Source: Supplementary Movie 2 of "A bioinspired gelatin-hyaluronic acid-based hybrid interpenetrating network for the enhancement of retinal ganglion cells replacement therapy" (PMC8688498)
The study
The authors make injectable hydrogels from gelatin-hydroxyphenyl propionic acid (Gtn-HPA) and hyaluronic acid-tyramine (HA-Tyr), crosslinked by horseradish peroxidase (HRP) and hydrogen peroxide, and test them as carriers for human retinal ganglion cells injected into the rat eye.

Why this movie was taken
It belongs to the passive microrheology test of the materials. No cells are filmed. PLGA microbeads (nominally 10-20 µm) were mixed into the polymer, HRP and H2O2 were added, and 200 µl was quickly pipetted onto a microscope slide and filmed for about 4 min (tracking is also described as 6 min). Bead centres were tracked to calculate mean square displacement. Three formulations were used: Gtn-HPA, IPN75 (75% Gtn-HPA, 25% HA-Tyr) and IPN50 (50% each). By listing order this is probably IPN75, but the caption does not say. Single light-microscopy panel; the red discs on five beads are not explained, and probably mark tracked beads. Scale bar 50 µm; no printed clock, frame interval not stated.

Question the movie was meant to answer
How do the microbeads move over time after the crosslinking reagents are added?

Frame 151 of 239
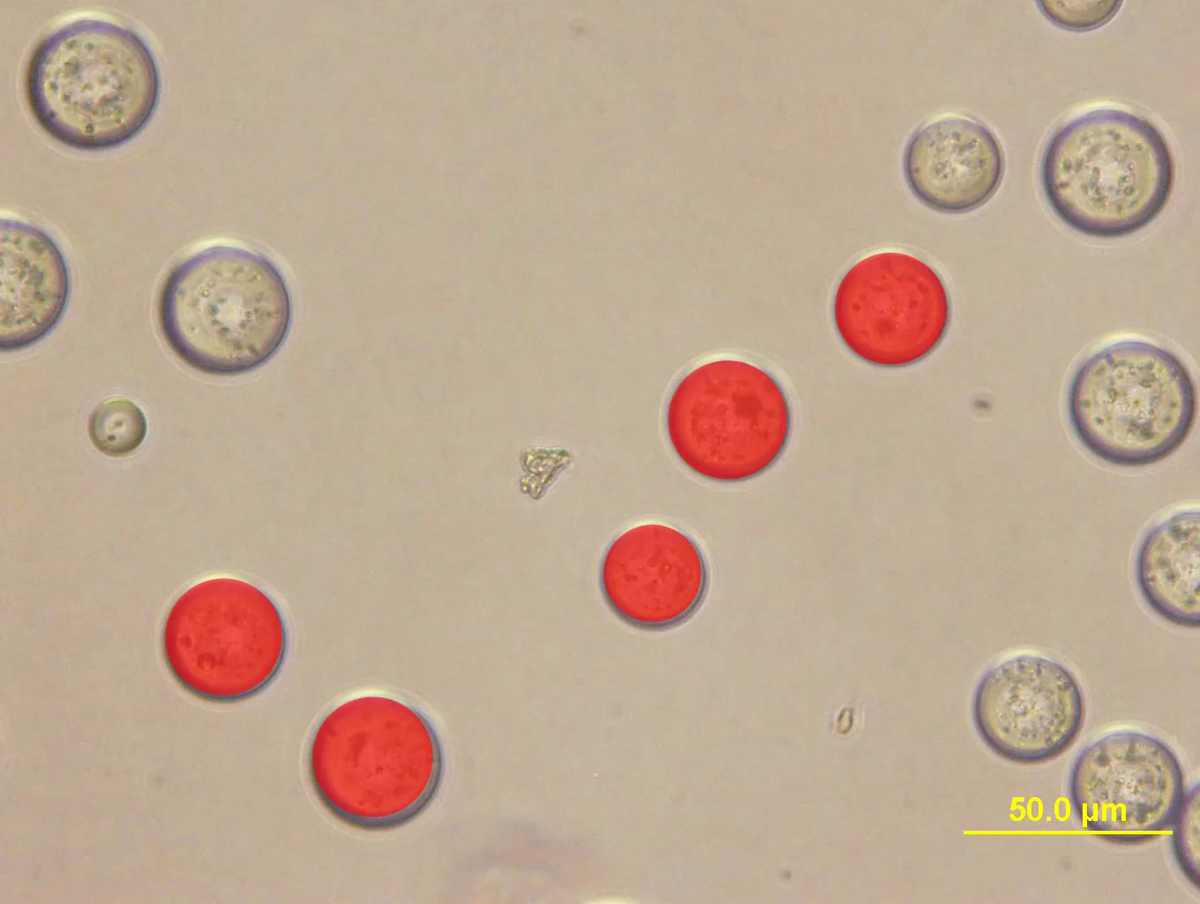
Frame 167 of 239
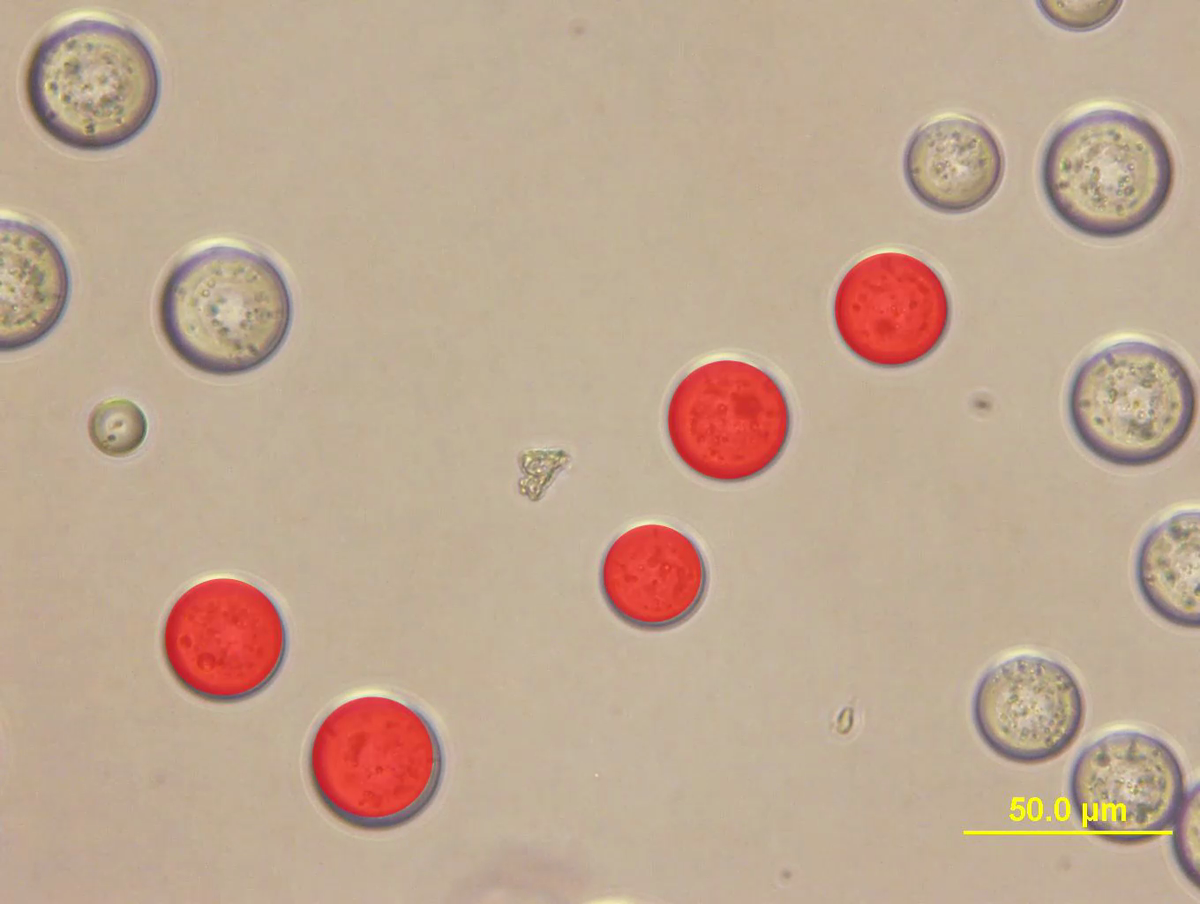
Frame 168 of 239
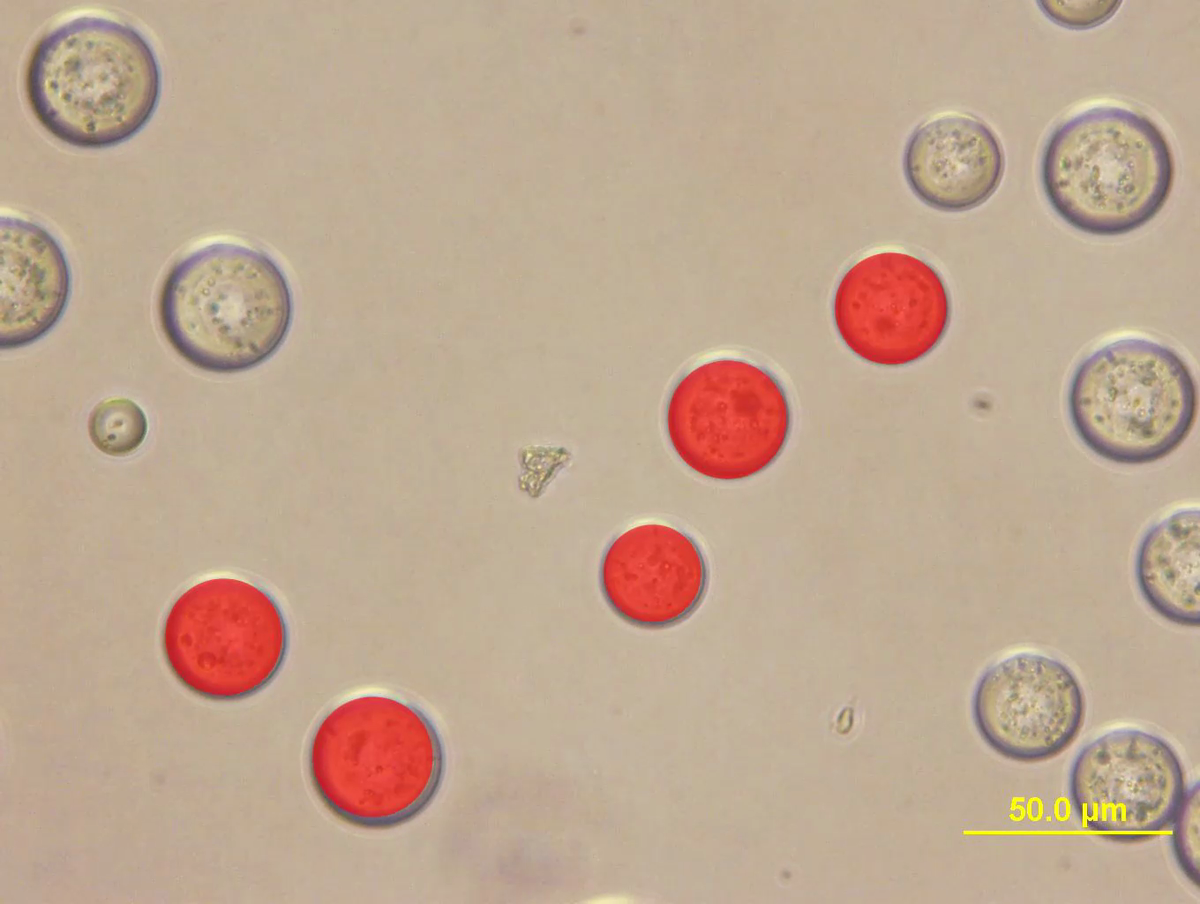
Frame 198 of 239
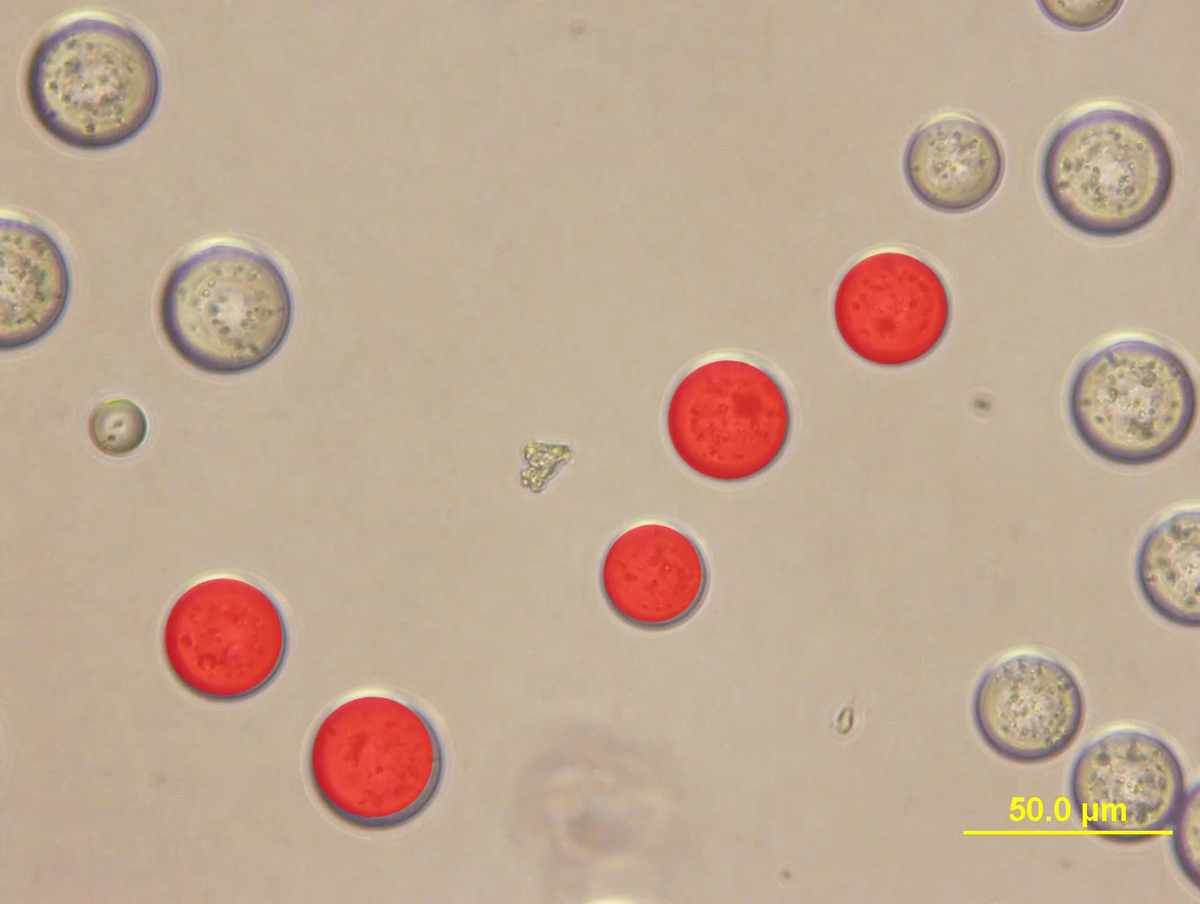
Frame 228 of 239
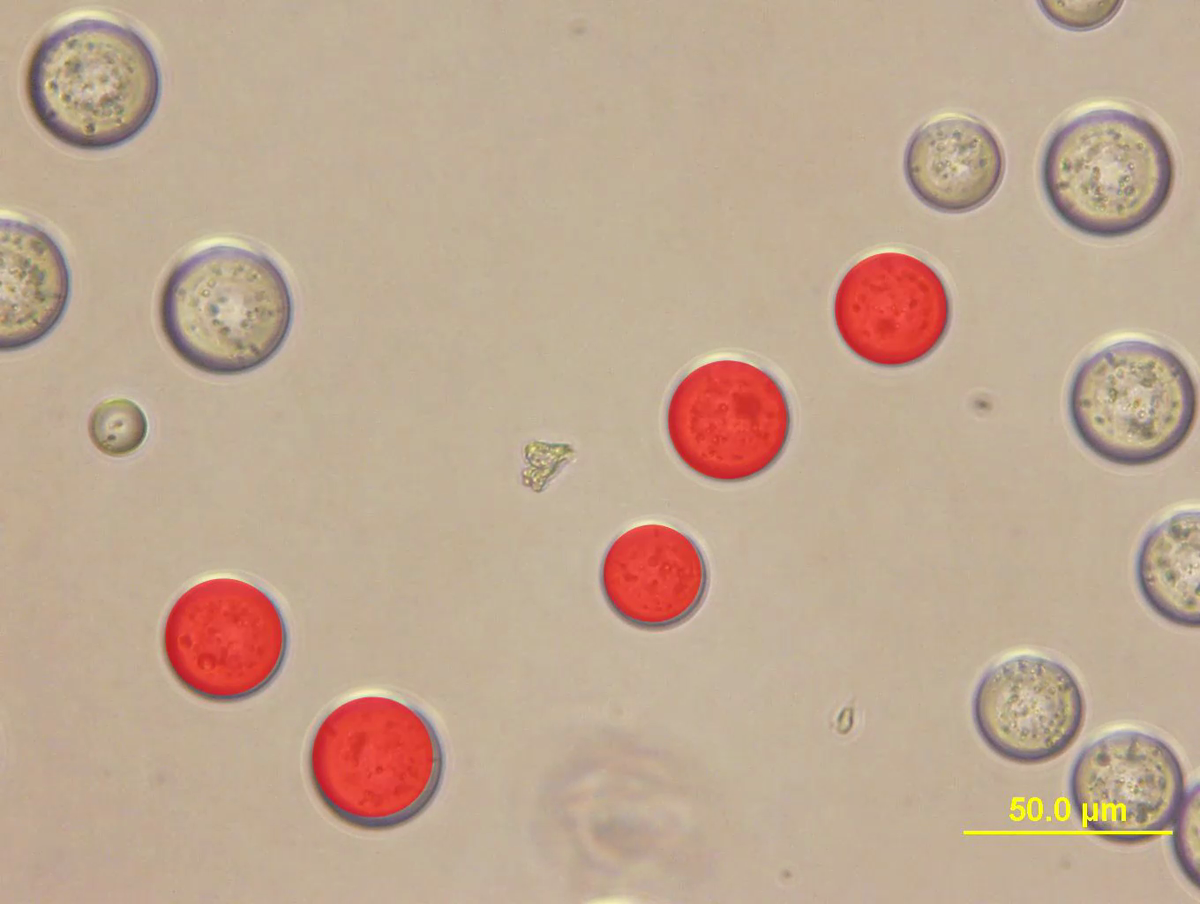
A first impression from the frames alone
Beads are displaced backwards in one step and creep back over tens of frames, like elastic recoil. Seen: between frames 167 and 168 the large beads shift about 0.3-0.8 µm against their earlier creep, reach about 0.3-1 µm within a few frames, and recover roughly 70-100% over about 20-30 frames. The slide-fixed specks do not move. The shift is only 1-2 pixels. Established: a purely viscous liquid does not return beads to their starting places after a single push, whereas a viscoelastic solid recovers with a delay. Inference: an accidental step strain late in the movie may show elasticity near the glass more directly than the passive motion does. Springy attachment to the glass or a transient tilt of the light could look the same.

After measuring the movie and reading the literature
Pushed beads spring back while nearby debris does not
When the drop was jolted late in one film, all 12 measured beads near the glass moved up to about two-thirds of a micrometre and mostly crept back, but the one loose debris particle and the one higher bead that could be followed did not, so the spring may be the beads' hold on the glass and not a set gel.

The cause of this event is untested: there is no control without HRP, no non-stick slide and no height measurement, and none can be made from the files.

The event itself is real. Between frames 167 and 168, 12 of 12 beads step 0.7-2.4 px in one frame, against a baseline maximum of 0.40 px. They reach a median of 0.57 µm and recover a median of 78% (61-86%) by about frame 198; none recovers fully. Pores and rims agree in 7 of 7 unmarked beads, and the two usable slide specks barely move. Light tilt, refocusing and splicing are therefore unlikely, though a small change in rim contrast is unexplained.

The question is what is elastic. Two free particles argue against a generally set gel. A defocused bead, evidently higher in the drop, had been flowing before the jolt, was thrown about 25 µm and did not return in y; that it is the same bead before and after is inferred. One debris particle, in focus among the beads, moved with them and kept going. It also wanders: its detrended MSD is roughly 12-28 times that of four beads, before and after the jolt. So at that spot the medium seems liquid while the beads are held. Diffusion and irregular flow cannot be separated here.

The most likely reading (about 0.55) is that settled beads were attached to the glass by a soft, lossy link. They also stopped creeping one by one, as expected for attachment, though patchy flow could do the same. A gel layer about one bead deep stays open (about 0.28): the debris moved about 1.5 times as far as the beads and may sit higher.

Movie 3 gives mixed support. Of seven intervals, five show partial recovery (medians 50-71%) and two none, with wide spread between its 10 beads. A bead above focus partly reverses too, so return flow contributes. Movie 1 has no late jolt.

The paper does not discuss or plot the event in the parts I read, and takes gel points from such tracks as Brownian motion. Supplementary Fig. 3c could be read only as a caption. Fig. 1d starts near 10 µm2; a 15.6 µm-radius bead in water would give about 0.11 µm2 in 2 s, and the movie gives 0.008 µm2 or less over two frames outside the jolt. With no stated frame interval this is only indicative.

Delayed bead response is a known kind of behaviour (PMC4649616). What remains is a caution for this movie: bead arrest may report attachment to glass.

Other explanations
1. A continuous soft gel layer about one bead deep, with liquid above: about 0.28. For: partial late recovery, A/R roughly constant (0.025-0.049), and debris possibly above the layer. Against: non-recovering, wandering debris in apparent focus among the beads (n = 1). Amplitude-radius correlation is weak (rho 0.45, p 0.14).
2. Return flow carrying beads back: about 0.1 in this movie. Against: 1 of 1 debris particle and 1 of 1 upper bead do not return in y. In movie 3 it is a serious contributor.
3. Recoil of a set gel throughout the drop: about 0.04. Against: the upper bead flowed before the jolt and did not recover.
4. Optical or file cause (light tilt, refocus, stage, splice): about 0.03. Against: still specks, pores and rims agreeing, lasting displacement of debris and upper bead, near-constant brightness. The small rim-contrast change is the one measurement for it.

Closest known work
Nearest paper opened: PMC4649616 (passages): step force on beads in the oocyte nuclear actin network, creep fitted by Kelvin-Voigt plus dashpot. Same: delayed viscoelastic bead displacement. Differs: controlled force, beads embedded in a network, no glass contact. Left as new: only the accidental comparison of held beads with a free particle in a Gtn-HPA/HA-Tyr drop.
PMC8688498 (source; passages, Fig. 1, supplement text opened): same movies; reads bead arrest as gelation, with no recovery test.
PMC6517517 (passages opened): multiple particle tracking through gelation, small thermal probes at 30 frames/s; no jolt or recoil in the passages read.
PMC12388072 (opened for drift, recoil, wall, sediment): review; only an unrelated caption and reference-list entries came back.
PMC11057034 and PMC9078457: search results only, not opened. Searches returned no report of bead recoil on glass in this gel; they cover titles and abstracts only.

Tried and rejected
First tracking run gave no output; second had a sign error and diverged; both discarded. Whole-run rim tracking of R3 and red beads failed early (marker edges), so red rims are not used. Frame-difference peaks at f20, 37 and 73 have no matching bead steps. Rim/pore ratio as proof of rocking: rejected, 0.96-1.25 in movie 2 and 0.93-1.16 in movie 3. Size dependence of recovery time: not significant (rho 0.26, p 0.41) and resting on one small bead. Upper-bead matching is weak at f167-170 (correlation 0.39-0.68, x at the search edge until f174); the arc match (0.82-0.95) is used there. The upper bead's y motion in movie 3 before f93 is a tracker settling and is not used. No modulus was computed, since force and frame interval are unknown.

